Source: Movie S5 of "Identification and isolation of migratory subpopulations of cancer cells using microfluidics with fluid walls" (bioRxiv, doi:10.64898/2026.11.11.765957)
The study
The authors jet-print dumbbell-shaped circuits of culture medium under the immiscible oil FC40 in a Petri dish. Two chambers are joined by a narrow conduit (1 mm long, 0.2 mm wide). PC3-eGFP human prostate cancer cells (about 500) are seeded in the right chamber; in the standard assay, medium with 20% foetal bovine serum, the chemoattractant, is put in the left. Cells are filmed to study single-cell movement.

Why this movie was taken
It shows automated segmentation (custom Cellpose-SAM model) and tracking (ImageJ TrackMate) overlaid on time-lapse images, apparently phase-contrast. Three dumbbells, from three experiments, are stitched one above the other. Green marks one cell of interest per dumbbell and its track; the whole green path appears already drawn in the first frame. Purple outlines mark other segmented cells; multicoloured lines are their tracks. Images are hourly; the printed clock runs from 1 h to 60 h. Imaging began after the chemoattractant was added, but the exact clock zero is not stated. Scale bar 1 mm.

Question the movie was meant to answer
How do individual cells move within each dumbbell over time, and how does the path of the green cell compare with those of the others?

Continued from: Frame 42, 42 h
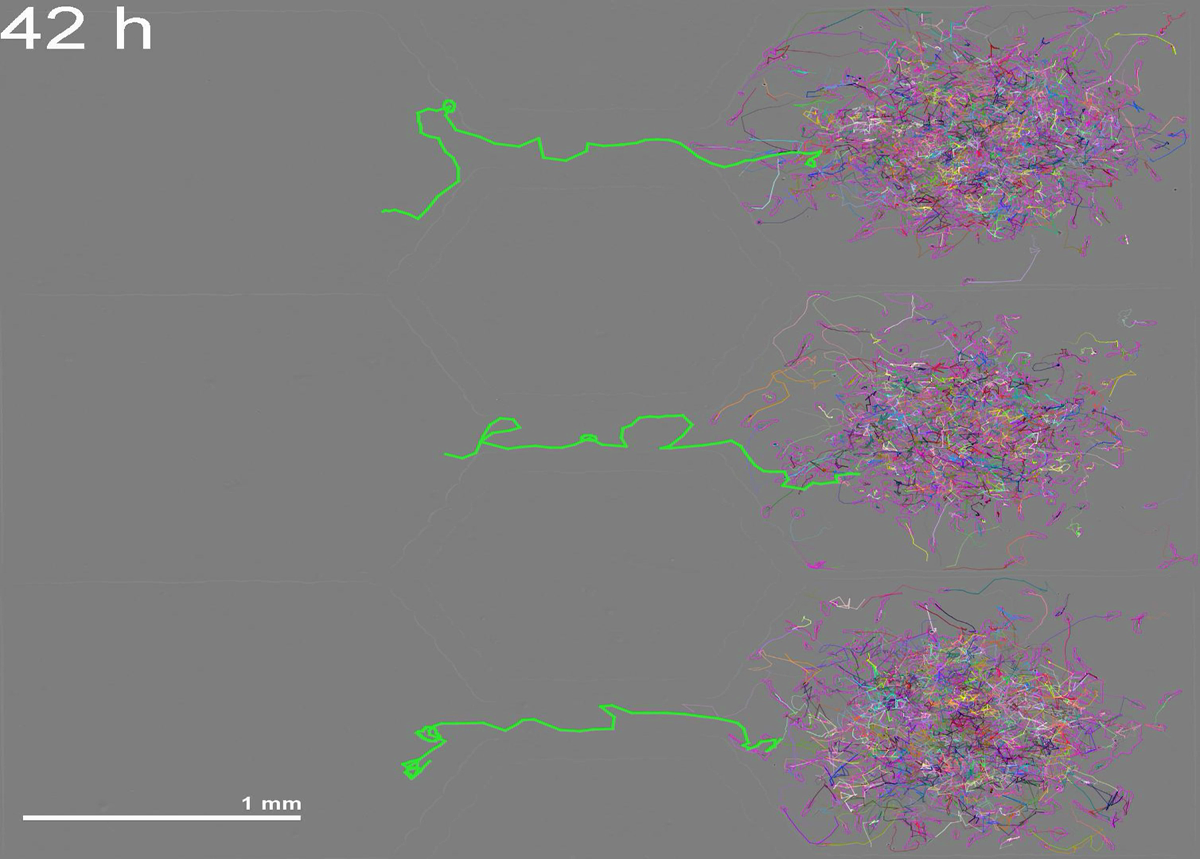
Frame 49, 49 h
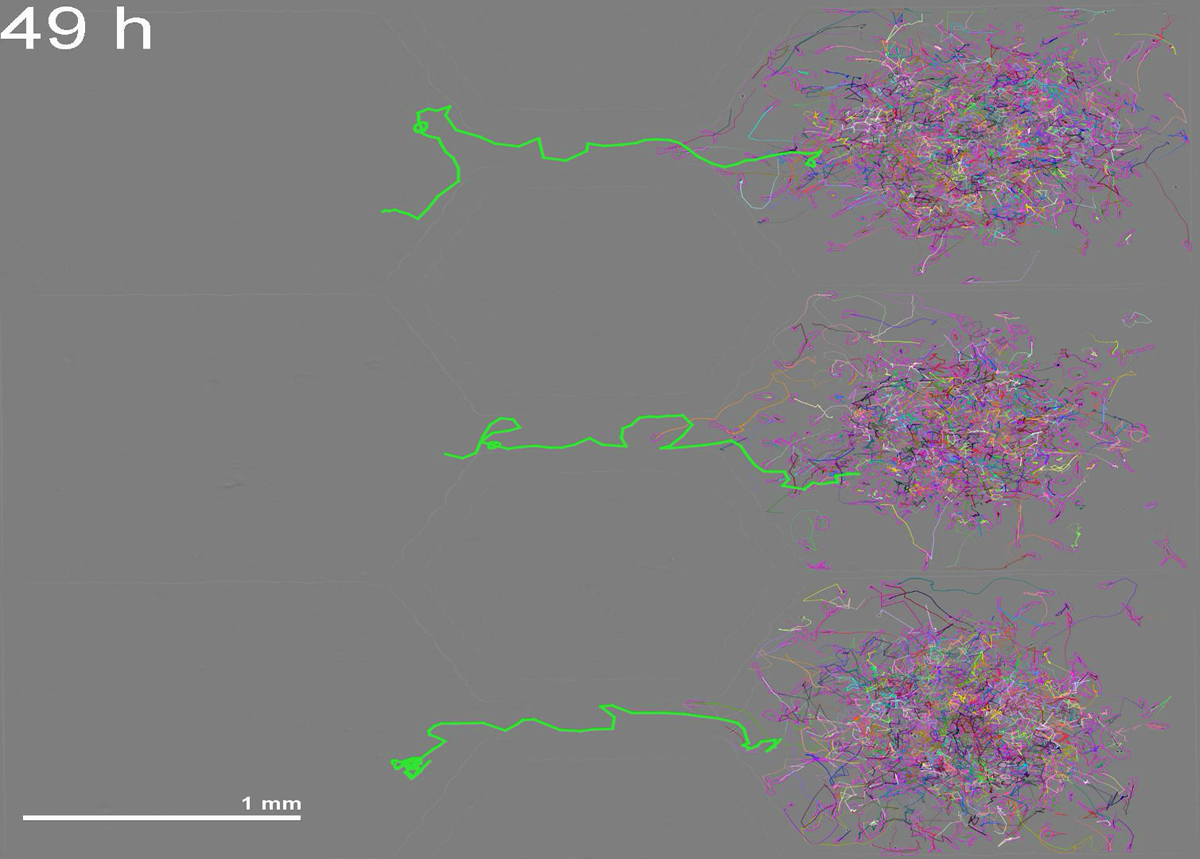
The selected PC3 cells keep the pattern of persistent crawling in the corridor and winding, slower movement beyond it. The middle cell, long the laggard, covers about 0.35 mm to the serum-side exit, near 50 µm/h, mostly alongside one wall. The upper cell detaches from the flank wall and moves a little deeper into the chamber, then nearly stalls on open floor at about 15 µm/h from 46 h.

The lower cell shows how it translocates: at the mouth its front advances into the chamber while its rear stays anchored, drawing the cell out to over 0.2 mm by 46 h. The rear then lets go, the body jumps about 70 µm in an hour, and a small dark remnant stays where the tail had been. It is probably a torn-off tail fragment, formed when adhesion at the rear outlasted contraction, although a separate small cell or debris in the same outline is possible. Two cells slowing after exit makes a chance pause less likely, but open space, a flatter gradient and saturated receptors still fit equally well.

Unselected cells are now inside all three conduits near the colony end, so my "exceptional" at 26 h needs softening. The growing traffic could reflect serum guidance or just accumulated dispersal. The latter remains plausible, since other upper-colony cells run away from the conduit or out sideways, and one makes a U-turn near the mouth.

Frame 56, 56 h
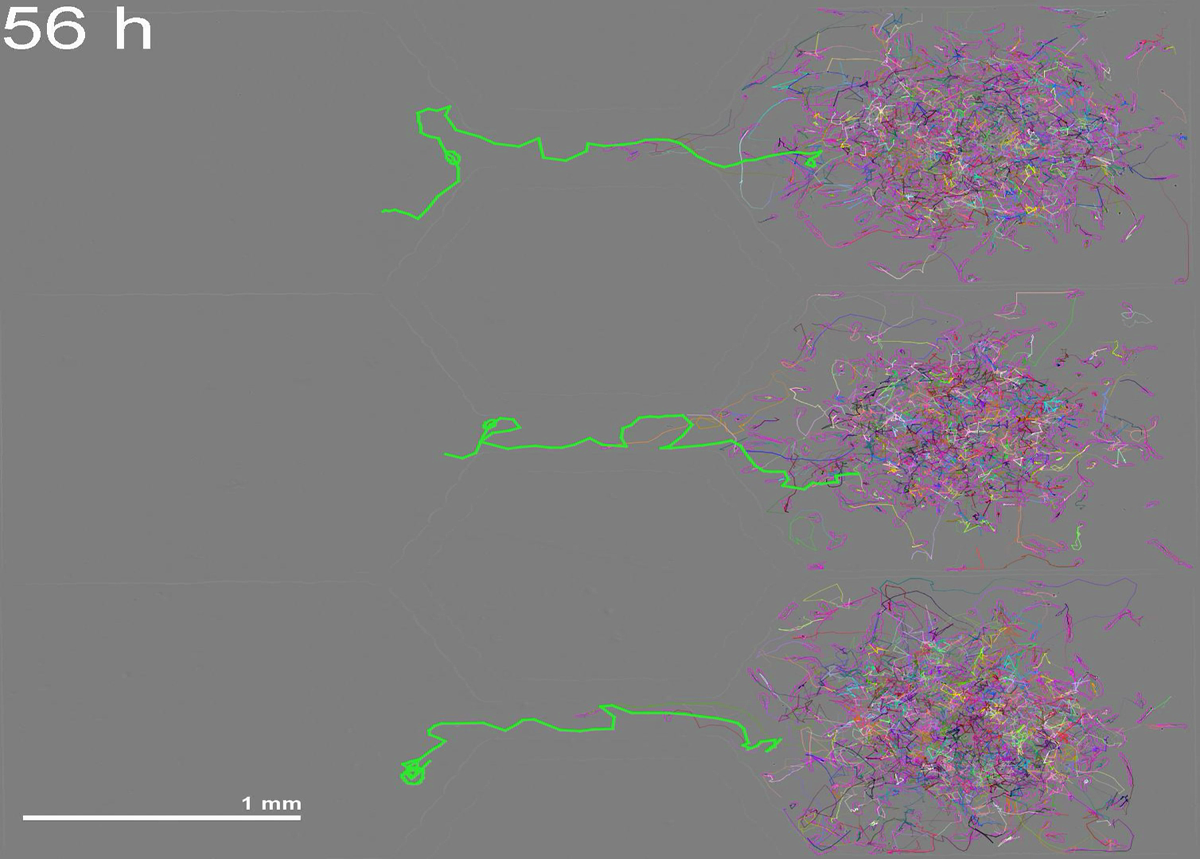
The selected PC3 cells keep moving but gain no depth into serum: beyond the corridor, turning cancels their displacement. The middle cell now joins the pattern, turning at the exit around 50 h, looping about 0.14 mm back toward the conduit by 53 h, then returning along the opposite wall, so seven hours of crawling near 50 µm/h yield under 0.1 mm net. The lower cell circles within a patch under 0.1 mm wide. The upper cell is different: it barely creeps until 52 h, at about 15–20 µm/h, then speeds up to about 35 µm/h and crosses the mouth obliquely, ending about 0.15 mm away and nearer the conduit. Speed and persistence therefore fail separately: the middle and lower cells lose direction while the polarity axis probably keeps re-forming, whereas the upper one had mainly slowed.

Unselected cells repeat both corridor behaviours. The leading lower one advances about 0.4 mm toward serum, near 55 µm/h, and those in the upper and middle conduits 0.1–0.2 mm. Yet two more middle-colony cells push into the conduit by about 53 h and are back at its mouth by 55–56 h, leaving faint remnants on the floor. Persistent transit is thus not unique to the chosen cells, nor is turning back; confinement and a gradient both still explain the runs. Elsewhere, an upper-colony cell continues along the far edge, away from serum.

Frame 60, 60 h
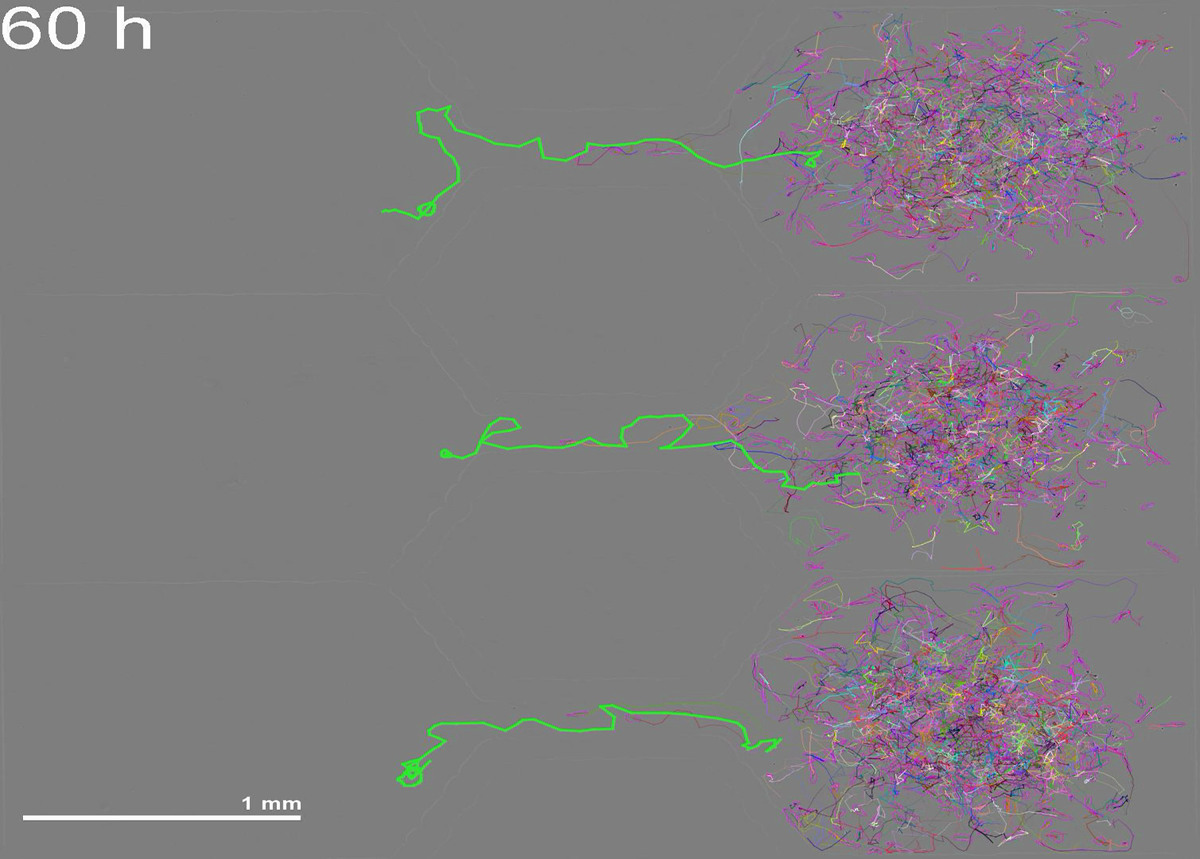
Two of the selected PC3 cells recover persistence beyond the conduit, so the low persistence at 56 h was a phase rather than a lasting change. The middle cell leaves its loop and moves almost 0.2 mm into open floor, reaching its deepest point in serum so far. The upper cell reaches the opposite flank of the flared mouth by about 57–58 h and then runs along that wall, covering about 0.2 mm at rates from about 40 to 90 µm/h. The lower cell still turns within its small patch. A corridor is therefore not needed for a directed run, although the upper cell's may be wall-guided, and a uniform loss of guidance by receptor saturation explains this mix less well than intermittent repolarisation.

Unselected cells are equally variable: the leaders in the upper and middle conduits gain roughly 0.1–0.15 mm, while the lower one nearly stalls. On the far side of the middle colony, another cell arcs away from serum.

By 60 h, most outlined cells remain in the seeded chambers. The green cells are early, successful crossers among variable wanderers; without serum-free controls, chemotaxis remains unproven here.

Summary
PC3 cells crawl on the dish floor within medium held by fluid walls. Protrusion, adhesion and rear release presumably drive them, with serum as a possible directional cue. At 1 h the cells form dense colonies and are already spread. By 6–12 h edge cells disperse on several sides, while crowded interior cells mostly follow short, convoluted paths. The selected cells linger, converge on the conduit entrances by 19 h and are inside by 26 h.

Transit is uneven: they pause, cross from wall to wall and repolarise, and the middle cell turns back between 26 and 29 h. The upper and lower cells reach the serum-side mouth by 42 h and the middle one by 49 h. Beyond it they turn often or slow, and the lower one stretches to over 0.2 mm and seems to leave a piece of its tail behind (44–49 h). Two run persistently again by 60 h. Unselected cells are inside all three conduits by 49 h, some having turned back, yet most outlined cells stay in the seeded chambers. Outlines sometimes drop out and older tracks vanish, so neither gives a complete record.

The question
The movie answers this partly. Individual cells alternate persistent runs with pauses and turns. The selected cells average about 40 µm/h, with single hours from 5 to 100 µm, and their typical speed is higher inside the conduit (about 45–60 µm/h) than in the seeded chamber (25–30 µm/h). They crawl 2.2–2.4 mm but end about 1.3–1.5 mm from their starts, mostly toward serum (compare 1, 19, 32, 49 and 60 h), whereas most others move locally or disperse in several directions. A few unselected cells repeat the conduit run as far as its middle, and others enter and retreat (40–42 and 53–56 h), so the chosen cells look like early members of a variable population rather than a separate class. Dense tracks and possible identity swaps hide many interior paths. Whether serum directs any of this is not answered: no gradient measurement or serum-free control appears, and the green cells appear chosen for crossing.

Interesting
1. Some cells follow the fluid walls. The middle selected cell lies against a conduit wall in about two-thirds of its hours inside (23–55 h), the upper one runs along the flared mouth (57–60 h), and unselected cells run along chamber edges, even away from serum (42, 49 and 60 h). I am fairly sure of the contact, unsure that walls guide the cells. Test: compare wall contact with simulated walkers, and turning angles near and far from walls, in wider conduits and without serum.

2. Cells reverse inside the conduit, both selected (middle, 26–29 h) and unselected (lower, 40–42 h; middle, 53–56 h). Polarity may re-form spontaneously or after touching a wall or neighbour, despite any gradient. The reversals are clear, their cause is a guess. Test: image Rac activity and a tracer for the gradient together, at minute intervals.

3. Crawling cells leave material behind: a remnant marks the lower selected cell's former tail (47–60 h), and others lie where unselected cells withdrew (54–60 h). Migrating cells are known to shed vesicles of about 2 µm, migrasomes, from retraction fibres (PMC11473597); these remnants look larger, so torn cytoplasm or debris is likelier. Later cells might read such traces, but a narrow corridor alone would also bring paths together. My confidence in any guidance is low. Test: image membrane-labelled cells at minute intervals, and compare later paths with and without the first crosser.

